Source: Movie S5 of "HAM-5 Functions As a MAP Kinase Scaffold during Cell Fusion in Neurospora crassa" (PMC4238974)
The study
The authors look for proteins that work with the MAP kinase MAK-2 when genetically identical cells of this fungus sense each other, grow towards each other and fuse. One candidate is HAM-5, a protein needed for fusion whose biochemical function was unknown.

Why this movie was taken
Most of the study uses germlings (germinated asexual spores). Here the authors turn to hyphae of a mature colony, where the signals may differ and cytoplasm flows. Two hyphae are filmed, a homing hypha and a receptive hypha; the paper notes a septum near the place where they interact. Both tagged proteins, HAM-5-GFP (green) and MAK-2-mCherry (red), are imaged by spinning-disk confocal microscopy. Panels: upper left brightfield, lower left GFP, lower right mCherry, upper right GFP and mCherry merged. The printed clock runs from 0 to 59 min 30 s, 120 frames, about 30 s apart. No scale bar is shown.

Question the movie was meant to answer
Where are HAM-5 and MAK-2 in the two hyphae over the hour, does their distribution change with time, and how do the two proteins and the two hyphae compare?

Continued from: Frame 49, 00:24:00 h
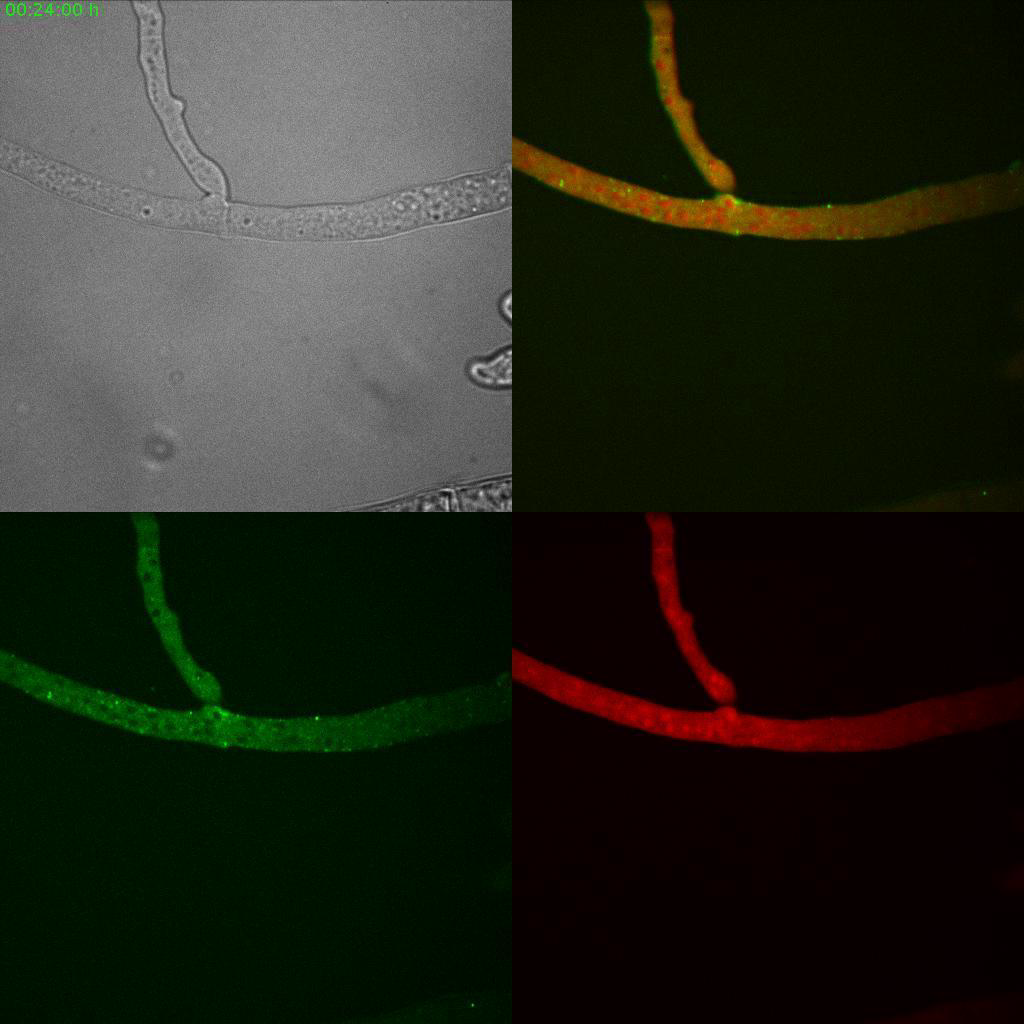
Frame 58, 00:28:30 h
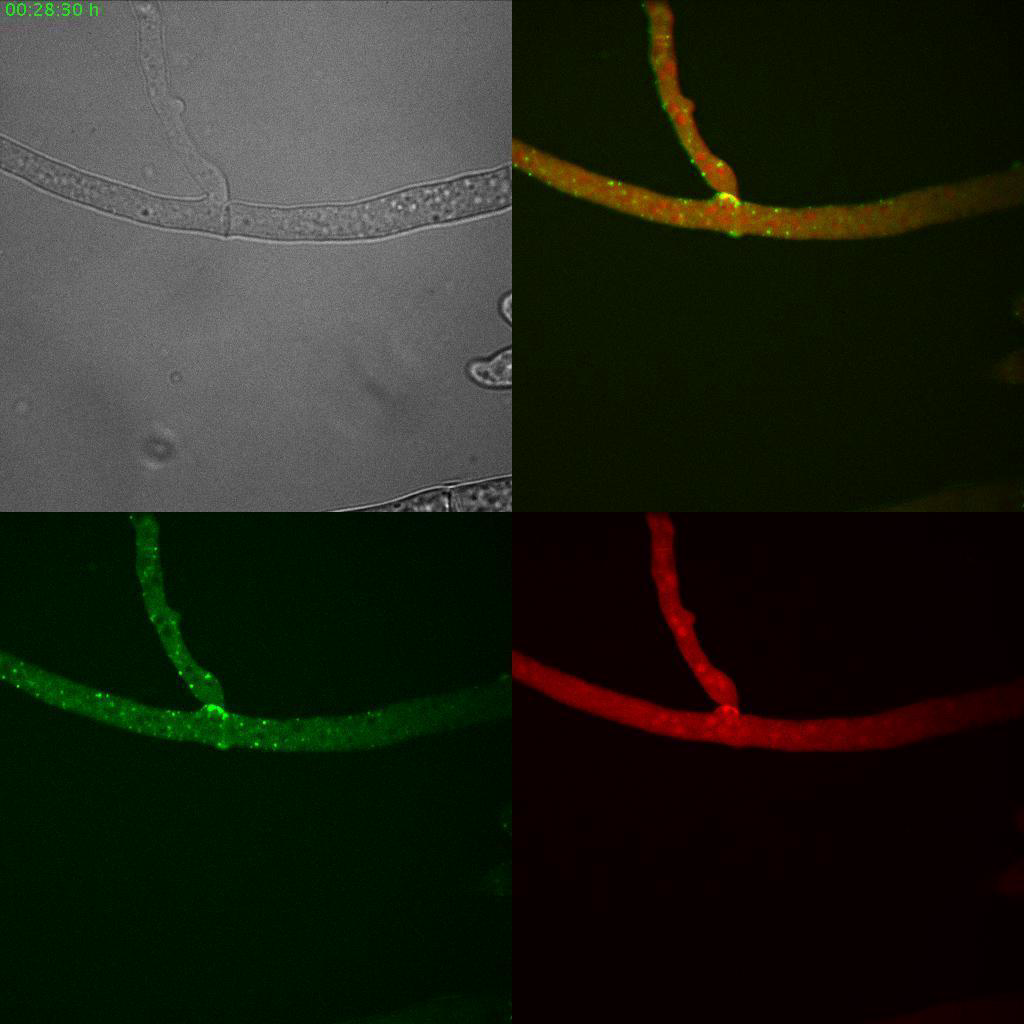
HAM-5 reassembles in both hyphae together for the first time, and the receptive hypha concentrates HAM-5 and MAK-2 in a cap on its peg, exactly where it meets the homing tip. Between 25 and 27 min both hyphae were nearly free of bright puncta, and the contact held about a third less HAM-5 than at 22:00 in a similar plane, so the weakening at 24:00 was a real departure. HAM-5 then built up at the contact from about 26:30, and by 28:30 it forms a bright arc while puncta appear in both partners.

Until 24 min the partners alternated. The homing hypha last peaked near 20:00 and showed only a weak rise near 25:00, so it seems to have waited about half a cycle and joined the receptive rhythm. Tight contact, or some link between the cells, may now couple them. In germlings another fusion protein, EOP-1, changes from opposed to synchronous oscillation after the cells merge (PMC13075794), but synchrony alone does not prove merger here.

MAK-2 traces the same arc, brighter than the cytosol beneath it. Cytosol filling the bump would not make a bright rim, so recruitment is likely, though overlap cannot show binding. The homing hypha has no matching cap, and the arc still spans the contact, with no visible pore.

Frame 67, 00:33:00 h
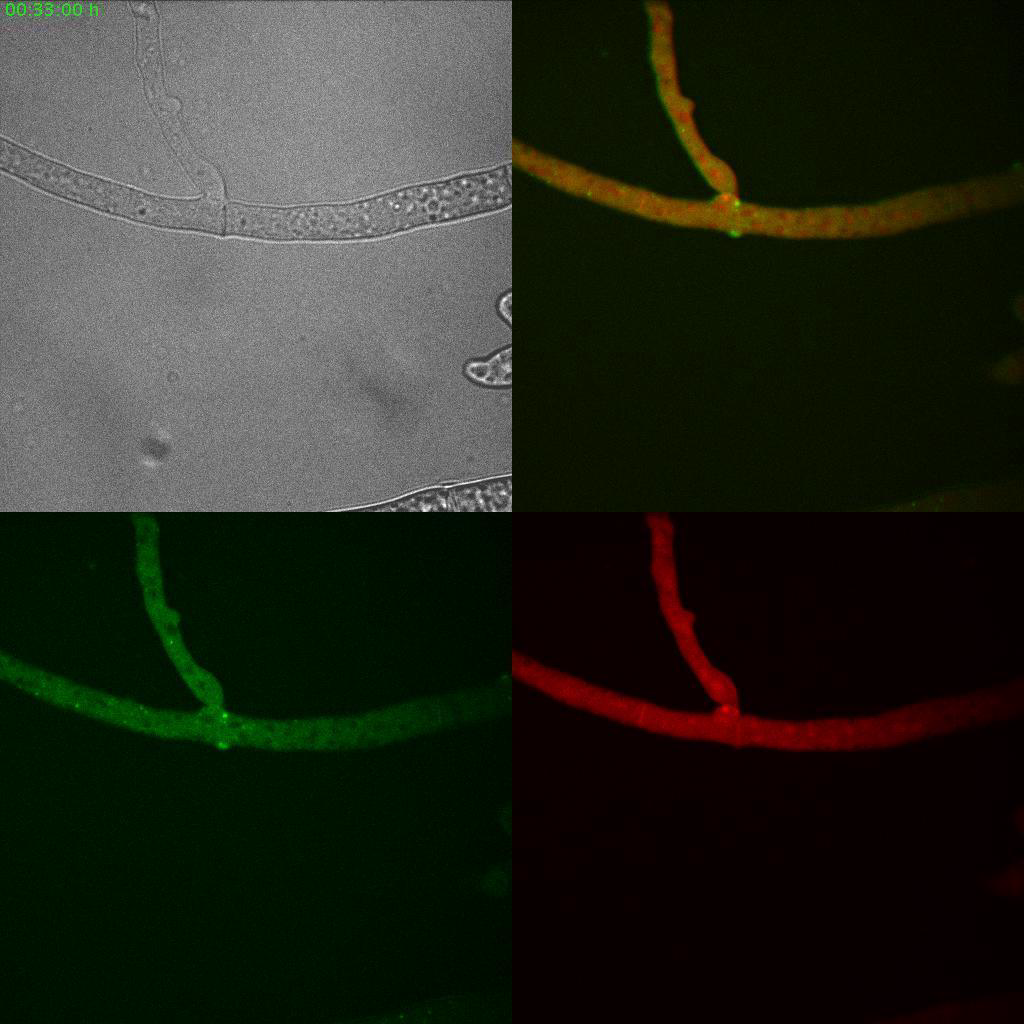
The contact loses its HAM-5 cap by 33:00 as both hyphae disperse their puncta together. The cap and puncta are strong until about 30:30 and clearly weaker at 32:00 to 32:30, while focus still matches 30:30, so most of this loss is real. It comes about 7 to 8 minutes after the previous low, as expected of a repeating cycle, and both partners now rise and fall in step rather than in turn. HAM-5 could be released each time the signalling complex is switched off, for example by MAK-2 activity, though nothing here shows the cause.

Only a spot beside the contact, at the septum's near edge, stays bright, along with its far-edge counterpart, supporting a septal pool that does not disperse fully.

MAK-2 has also lost its crisp arc, but keeps a brighter patch in the peg. It may leave more slowly than HAM-5, although cytosol or a nucleus could contribute.

Diffuse signal now nearly bridges the junction. Without visible flow or a clear opening, that shows close contact, not fusion.

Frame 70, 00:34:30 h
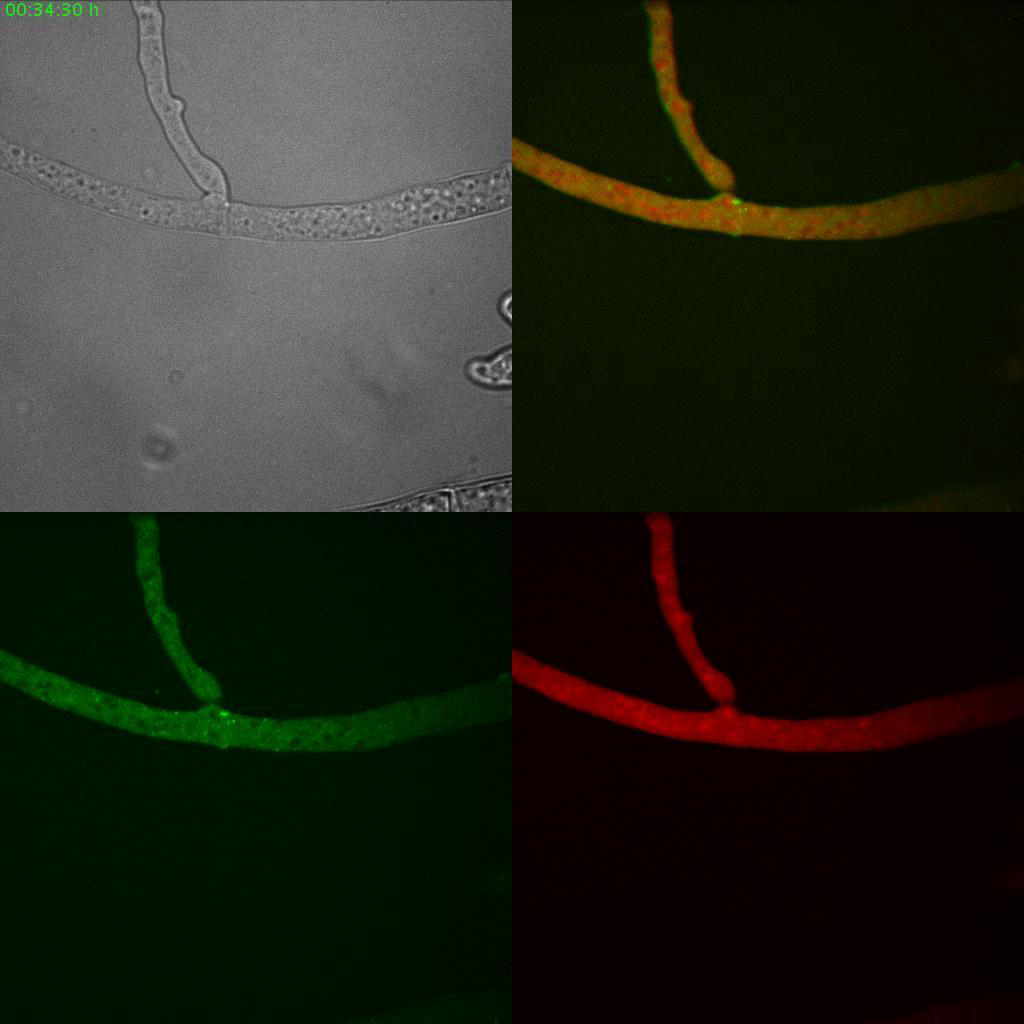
The two hyphae remain joined but unfused, and the receptive peg has not rebuilt its broad HAM-5 cap. The cap stays absent through 34:00 in much the same focal plane as at 33:00, which makes its loss more likely to be real, though 90 seconds is too short to call it permanent. HAM-5 persists as a bright patch where the septum meets the partner-facing wall, with only faint points on the peg. This residue could be a stable septal pool or the remains of the contact assembly. Focus shifts again at 34:30, so the far septal spot's dimming there need not mean that HAM-5 left.

In this plane the homing apex ends as a rounded tip, with a narrow dim band between it and the MAK-2-filled peg. The near-bridge of diffuse signal in my last note was therefore probably partly optical, and the intervening wall and membranes are likely still in place. MAK-2 forms no crisp arc on the peg.

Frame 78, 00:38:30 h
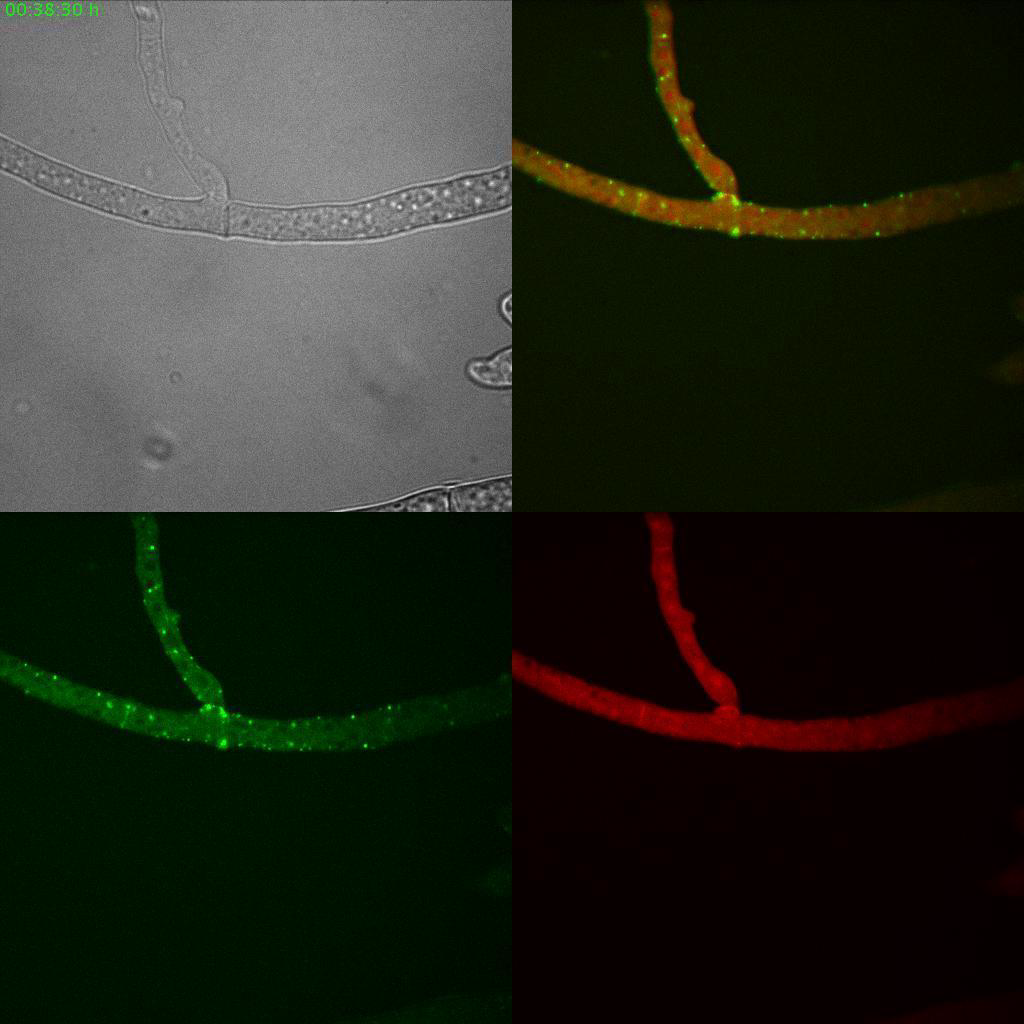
The receptive peg again carries HAM-5 where it meets the homing tip, and puncta refill both hyphae. The cap is back by 35:30 and stays strong to about 38:00. The plane from 35:30 matches that at 33:00 to 34:00, when the cap was absent, so this is real reassembly. Puncta build in both partners from 36:00, peak together near 37:30 to 38:00 and are starting to ebb at 38:30, about 8 minutes after the previous peak. The hyphae are thus cycling in phase.

HAM-5 also marks the septum more strongly in this phase, with a line across it and a bright far-edge spot, so the septal pool grows and shrinks with the cycle. Farther along the peg-side compartment HAM-5 draws a new thin line across the hypha, where brightfield now shows a faint cross-wall that was absent earlier. The receptive hypha is probably building another septum there, which would shorten the compartment taking part in the contact.

MAK-2 forms a band on the peg alongside HAM-5 and a weak septal line, consistent with co-recruitment at both sites. Neither hypha advances, and there is no visible pore, so the wall is probably still being remodelled.

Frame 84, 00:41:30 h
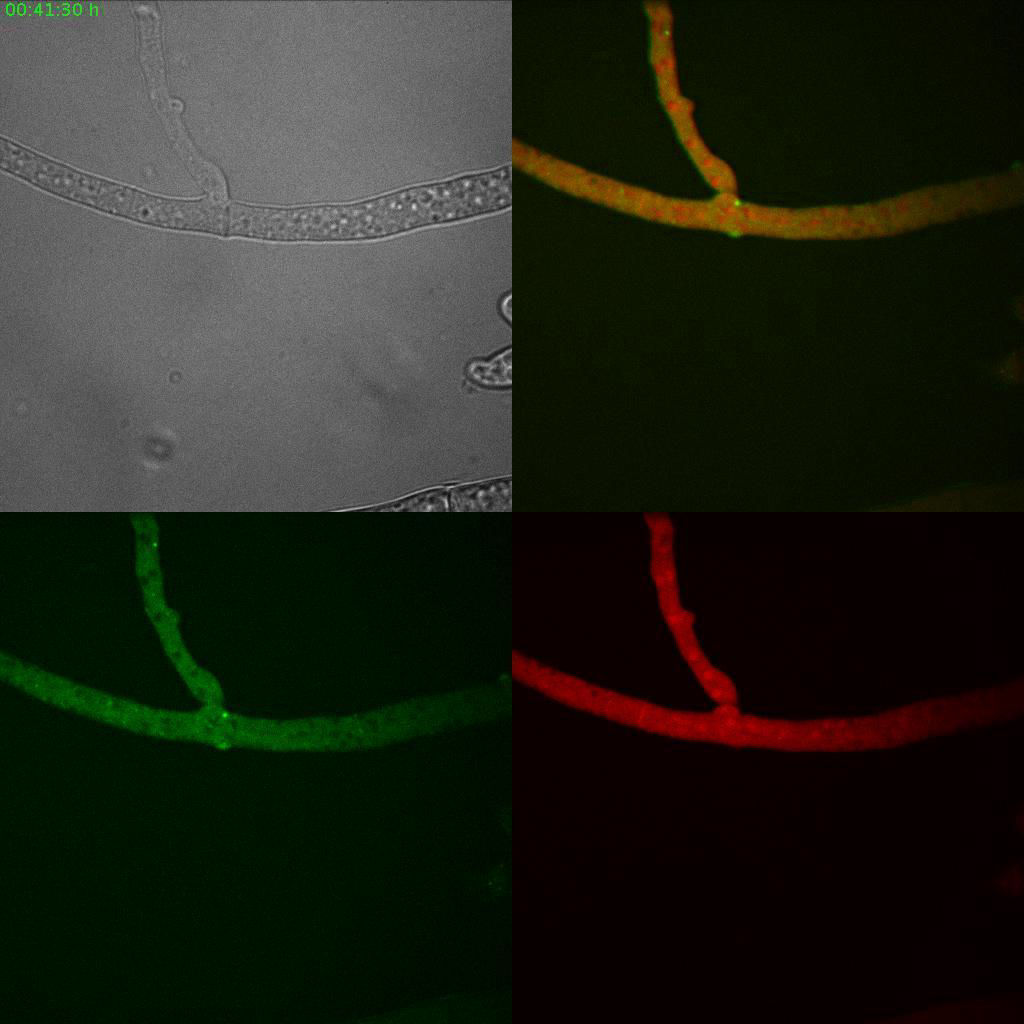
Both hyphae lose their HAM-5 puncta together, as they did by 33:00, and the protein probably disperses into the cytosol. The puncta thin from about 38:30 to 40:00 in a steady plane and are nearly gone by 41:00. They stay absent at 41:30, although the receptive walls and septum are sharp again, so the cycle is real. The diffuse HAM-5 signal brightens too, as release would predict, but MAK-2's diffuse signal rises as well, so part of that gain is optical.

The receptive peg also loses its HAM-5 cap, keeping mainly a spot beside the peg at the septum and a weaker one at the far edge. The septal spots have dimmed with the cycle but do not disappear. MAK-2's peg band fades with HAM-5, suggesting that the two leave the contact together. Round MAK-2 patches in the homing hypha match HAM-5-poor holes, as nuclei would, but their clearer look does not show import.

The change in phase in both hyphae contrasts with the turn-taking before 24 min. The junction does not advance or visibly open.

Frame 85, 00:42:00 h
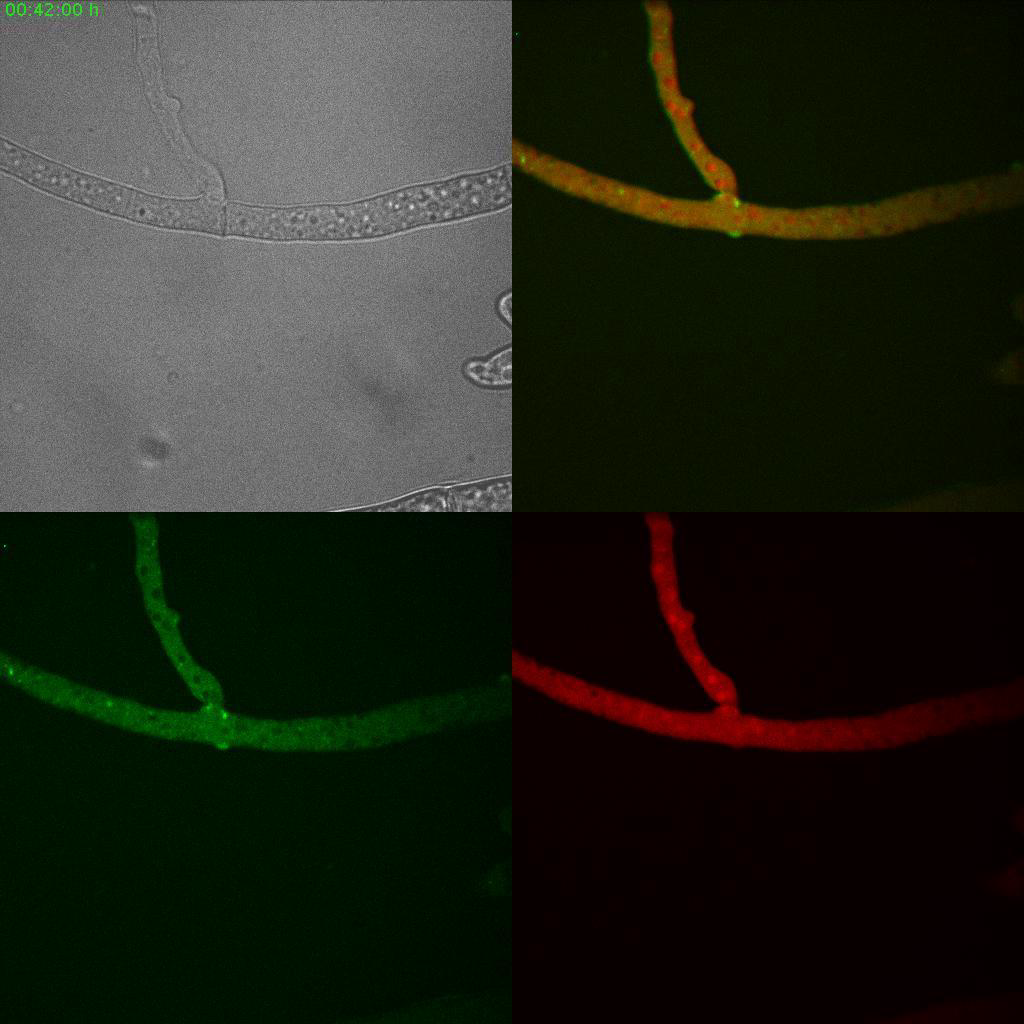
The receptive peg shows slightly more HAM-5 again at its junction with the homing tip, with weak signal over the peg and its flank beside the steady spots at both edges of the septum. A few puncta also return in the receptive hypha, mostly in the compartment on the peg's side of the septum, while the homing hypha stays nearly free of them. This could be the start of reassembly after the dispersal at 41:30, but the focal plane moved slightly and 30 seconds is too short to separate a new cycle from flicker.

The homing hypha's round MAK-2 patches are sharper and match dark holes in HAM-5, which strengthens the reading that nuclei hold MAK-2 and largely exclude HAM-5. Sharper holes suggest better focus on nuclei, so they add no evidence for import. MAK-2 forms no clear cap on the peg, and a thin dim boundary at the junction still gives no sign of an open pore.

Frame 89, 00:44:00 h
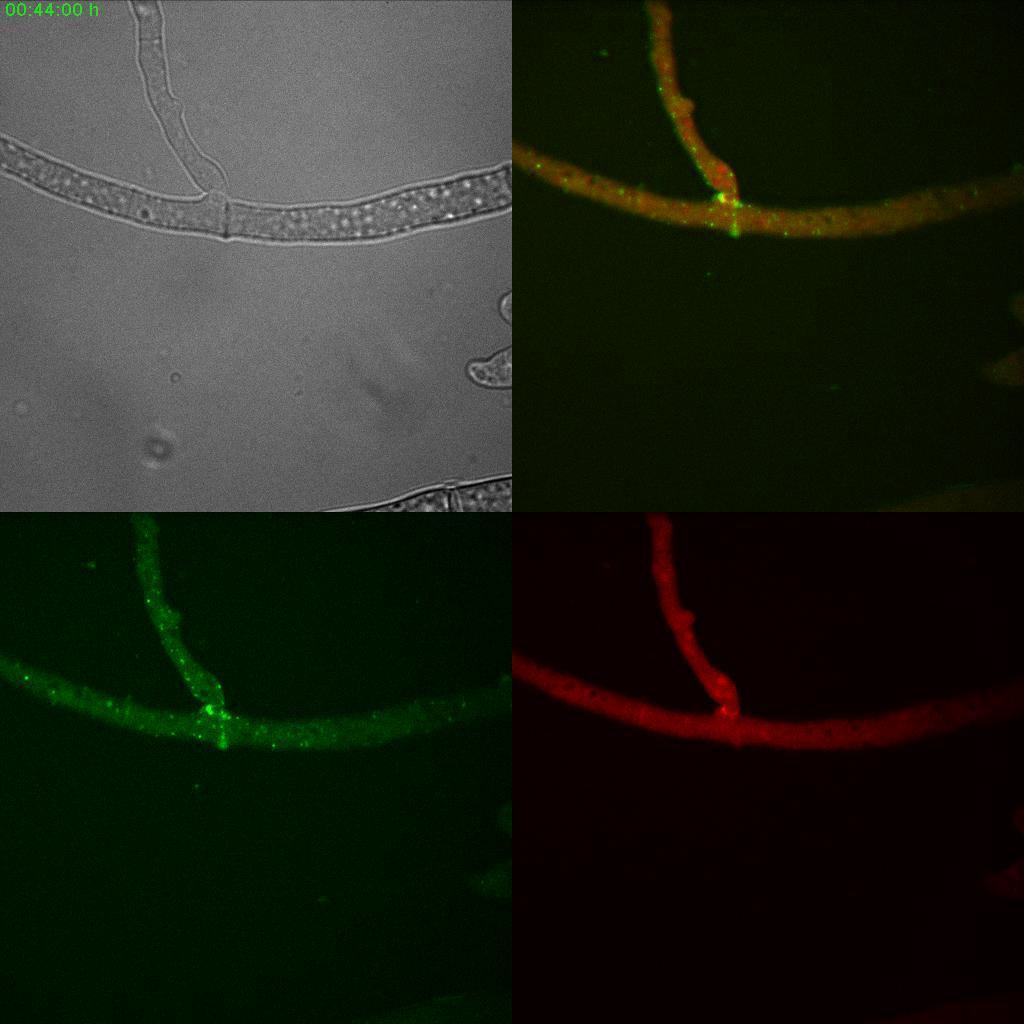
The receptive peg rebuilds its HAM-5 assembly where it meets the homing tip, so the weak signal at 42:00 does look like the start of a recovery. Scattered puncta and flank signal appear through 43:30 in a similar plane. At 44:00 the peg carries bright HAM-5 clusters, HAM-5 spans the septum to its far edge, and puncta stud both hyphae. The gradual part is probably real reassembly from the cytosol, but the final jump coincides with a focus shift and its size cannot be trusted.

Puncta return in both hyphae together, as they earlier faded together, which favours shared assembly cycles over turn-taking, if focus is not the cause.

MAK-2 also brightens in patches on the peg, overlapping HAM-5 while the surrounding cytosol looks dimmer. This supports modest co-recruitment, although MAK-2 does not join HAM-5's scattered puncta or clearly mark the septum. The hyphae do not advance, and no open pore is evident.

